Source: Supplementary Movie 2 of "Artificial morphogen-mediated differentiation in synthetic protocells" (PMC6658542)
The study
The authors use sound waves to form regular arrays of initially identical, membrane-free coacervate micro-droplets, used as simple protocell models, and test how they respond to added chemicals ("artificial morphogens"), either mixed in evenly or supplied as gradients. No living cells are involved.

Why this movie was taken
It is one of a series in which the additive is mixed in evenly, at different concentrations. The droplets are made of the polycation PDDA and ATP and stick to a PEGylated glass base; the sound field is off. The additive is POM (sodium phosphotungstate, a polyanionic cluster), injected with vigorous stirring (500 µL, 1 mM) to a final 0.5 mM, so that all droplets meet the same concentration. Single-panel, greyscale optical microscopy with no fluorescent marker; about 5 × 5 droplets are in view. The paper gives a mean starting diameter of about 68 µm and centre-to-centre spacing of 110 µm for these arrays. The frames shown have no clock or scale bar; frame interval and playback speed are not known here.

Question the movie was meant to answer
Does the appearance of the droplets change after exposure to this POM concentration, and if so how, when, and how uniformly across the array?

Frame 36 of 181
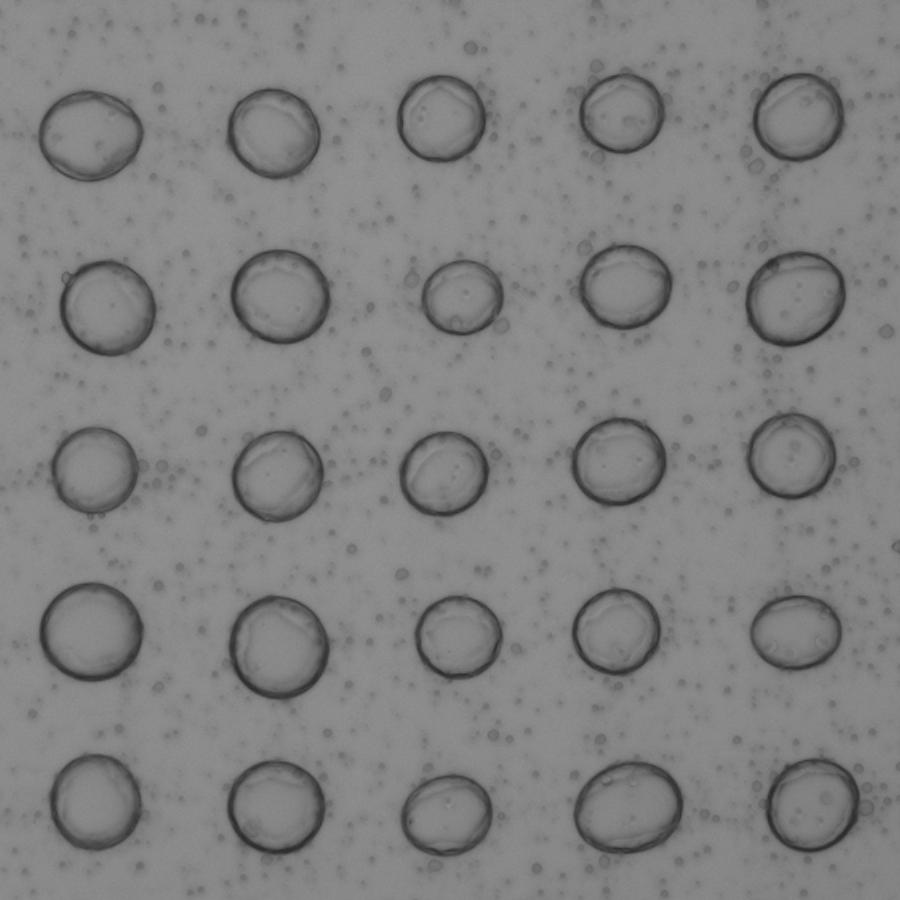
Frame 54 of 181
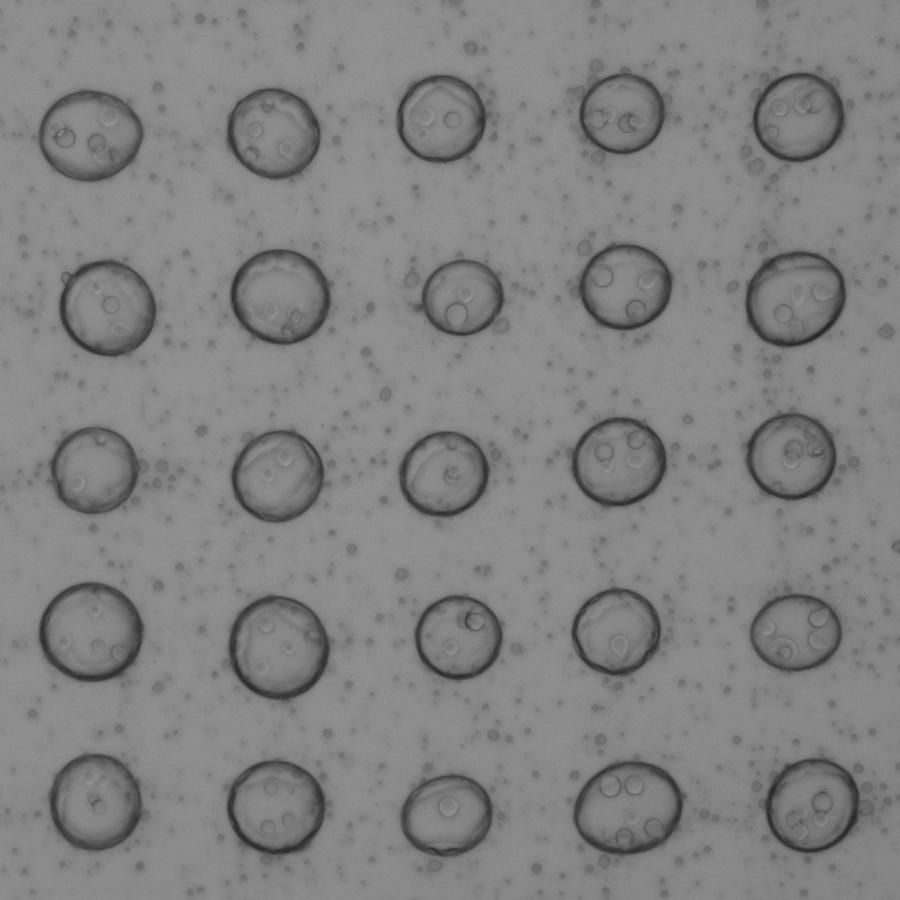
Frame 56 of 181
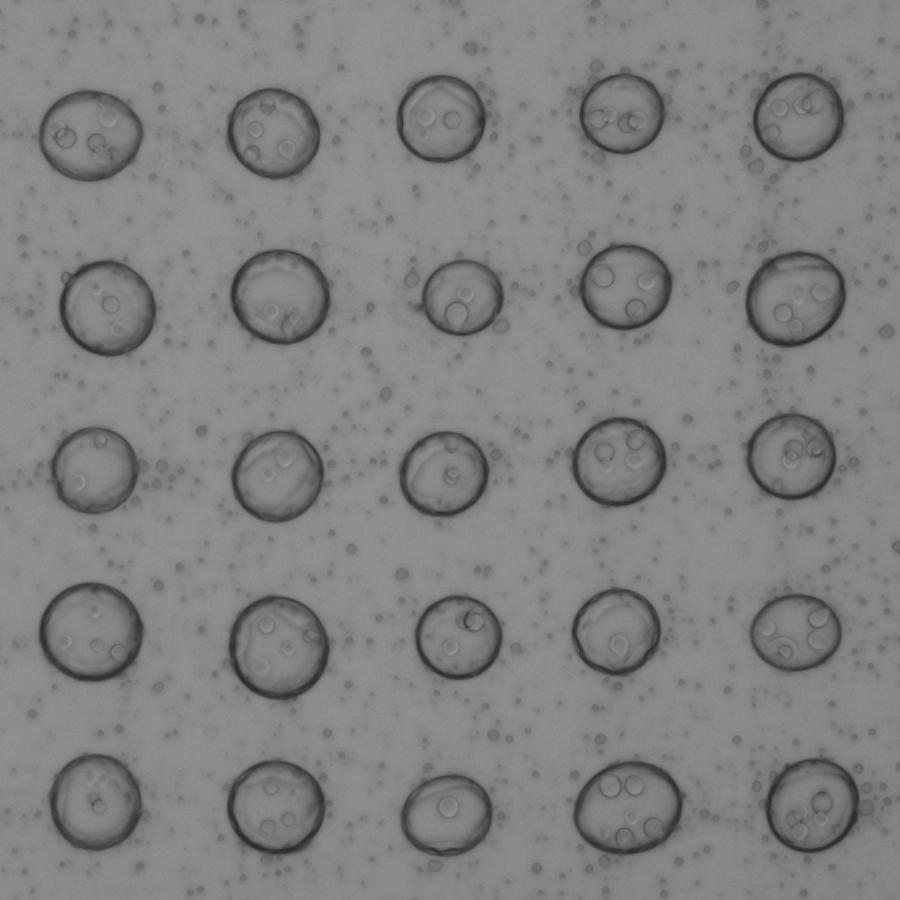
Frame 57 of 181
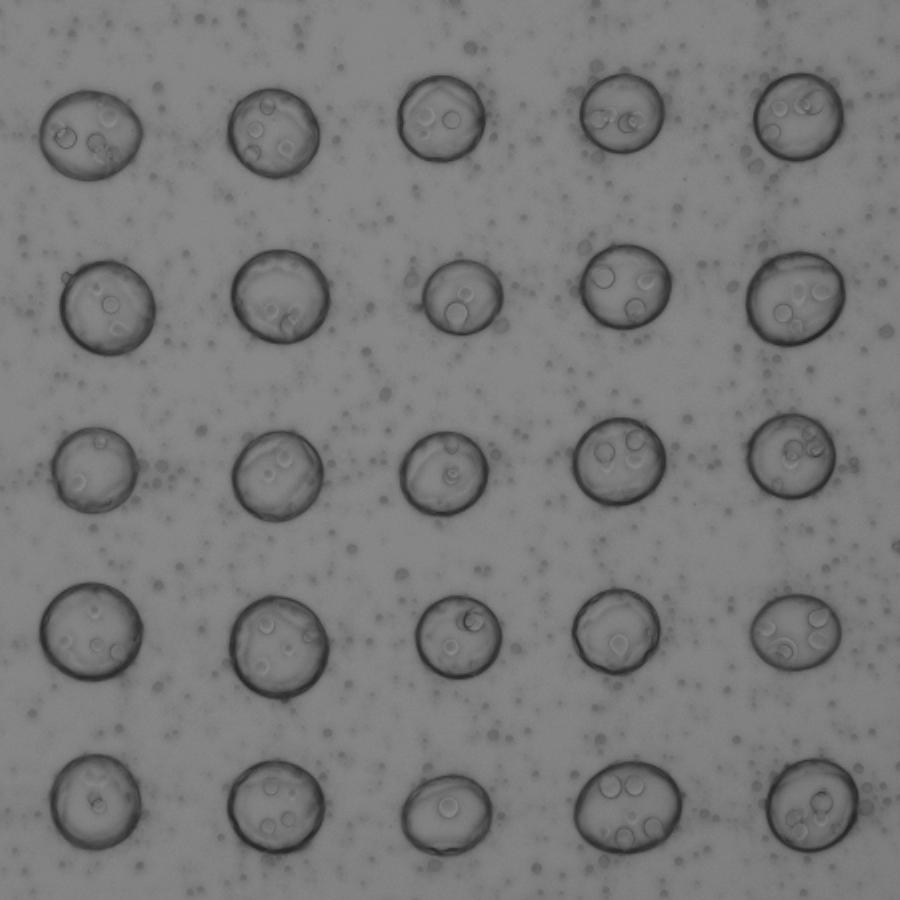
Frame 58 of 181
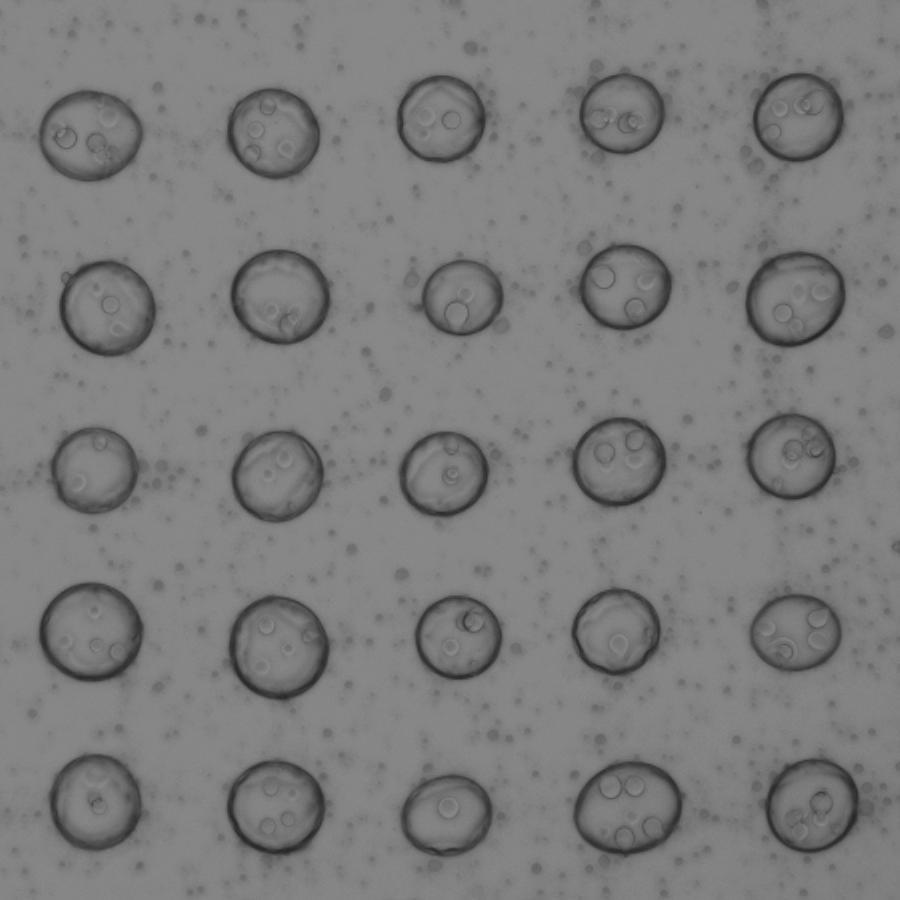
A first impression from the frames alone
Watery compartments grow inside protocells whose outer diameter hardly changes. Frames: clear interiors fill with sharp-edged vacuoles while outer outlines stay almost constant (the notes give about 0.1% change in array mean between 54 and 181). Established: lumen opening in related POM-treated coacervates is attributed to osmotic water entry. Inference: if the vacuoles were filled only by imported water, the most vacuolated droplets should widen by a few percent. Lack of widening suggests the PDDA-rich phase condenses and expels its own water (syneresis) as POM replaces ATP. Alternatively, uptake goes into height because the footprint is pinned.

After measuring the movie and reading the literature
Protocells fill with water pockets without widening
In one movie at the lowest additive dose, all 25 glass-bound protocell droplets fill with growing water pockets while none widens from above by as much as free swelling would predict; whether they grow upward instead, or the water comes from the droplet material itself, was not tested.

What was not tested comes first: nobody measured droplet height, total volume or polymer concentration here, so the source of the water in the compartments is inference.

What is seen is firm. In this one movie at 0.5 mM POM, 25 of 25 droplets develop clear compartments, which grow and partly fuse. Isolated ones grow from about 10 to 20 pixels radius in the bottom row's third droplet and from 9 to 14-17 in the second row's fourth. The outline barely moves: from frame 36 to 181 the mean change is -0.2 to -0.6%, within 1% in 18-21 of 25 droplets, and only one widens by more than 1%. Free isotropic swelling by the roughly estimated final compartment volume should give about 4-9%; 25 of 25 fall below half of even their lower expectation. The first reader's 0.1% was too precise.

Focus moved between frames 54 and 84. In the steadier stretch afterwards, compartments still grow, and 25 of 25 outlines stay within 1%, falling slightly. The same edge method finds widening in 24 of 25 droplets at 2 mM (+14%) and 25 of 25 at 1 mM (+11%), so real widening would have been noticed.

Constant width does not show that the polymer phase squeezed out its own water. That argument needs droplets free to widen. The authors' confocal image shows hemispheres strongly attached to glass, and they explain the 1 mM balloons by vertical growth when osmotic pressure cannot overcome adhesion. A pinned hemisphere could hold the compartments by rising 3-6 micrometres, widening at most about 1% (geometry). I put this at about 55%.

Evidence against it: width falls slightly rather than rising, and the hint that fuller droplets shrank less disappears in steady focus (rho 0.11). Outlines also dip near injection, in 25 of 25 at 0.5 mM (-1.6%), suggesting early water loss or an imperfectly pinned edge. At 1-2 mM the dip is 6-8% by threshold but inconsistent by edge fitting, so it stays a hint.

The compartments are the paper's own result, and vacuoles growing in droplets of unchanged size under a weak drive, with expansion under a stronger one, were reported in electrically driven coacervates and attributed to osmotic import. What remains new is a size limit for one dose in one movie. Confocal volumes, or the same dose on unattached droplets, would decide.

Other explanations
1. Mixed import and matrix condensation, about 25%. FOR: the outline dips before lumens: 25 of 25 at 0.5 mM (frames 6-11, debris contrast nearly unchanged); at 1 and 2 mM by eye and threshold, 6-8%. AGAINST: the radial method gives smaller and inconsistent dips (means -2 to -5%; 16-19 of 25 below -2% but 4-8 of 25 above +2%) while debris contrast also changes; at 0.5 mM the dip ends well before lumens; osmotic loss or optics could do it.
2. Mainly syneresis (first reader), about 13%. FOR: predicts constant or slightly falling width, as seen. AGAINST: same chemistry clearly gains size at 1-20 mM; a pinned base gives the same top view; matrix concentration not tested.
3. Stiff shell, with matrix or its water exported outside while lumens import, about 4%. FOR: slight late decrease. AGAINST: no efflux seen, not tested.
4. Artefact: widening hidden by refocus, about 3%. FOR: focus changed 54-84. AGAINST: 0 of 25 widen over 1% at 84->181; same method detects widening in Movies 1 and 4.

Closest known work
PMC4756681 (opened), nearest pattern: polylysine/DNA coacervates in a field grow 1-3 vacuoles at 30-40 V/cm while 'effectively unchanged in overall size and shape', but expand and contract at 50-70 V/cm; osmotic import of external phase is the given cause. Differs: field-driven, cyclic, no POM membrane. Thus vacuoles without size change at weak drive, with expansion at strong drive, is already in print in a related system.
PMC10275875 (opened): DNA droplets; droplet swelling used to separate imported solvent from converted matrix. Differs: enzyme-driven, swelling seen.
PMC6658542 (source, opened): same droplets; lumens, osmotic entry, adhesion-limited vertical growth at 1 mM; no outline measurement at 0.5 mM.
PMC6941959 (opened): contracted and expanded Ru-POM/PTA vesicles along a gradient, explained osmotically.
PMC9306657 (opened): alginate/silk coacervates inflating via multi-compartment forms.
Left as new: only the count and size limit on widening for POM at 0.5 mM. Searches covered open abstracts; the original POM vesicle paper (ref. 50) was not read.

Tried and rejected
Threshold segmentation of the main movie gave +5% then -1% because halo and debris sharpness changed with focus; replaced by radial edges. Lumen-fraction correlation: positive across the refocus, absent in steady focus, not used as proof. Circle fits in droplets 2, 8, 12 rejected (merged or not round). Early contraction at 1-2 mM looked uniform (6-8%) by threshold but mixed by radial edge, so it is only suggestive. After Movie 4 frame 22, droplets elongate and touch; later frames not used for width.

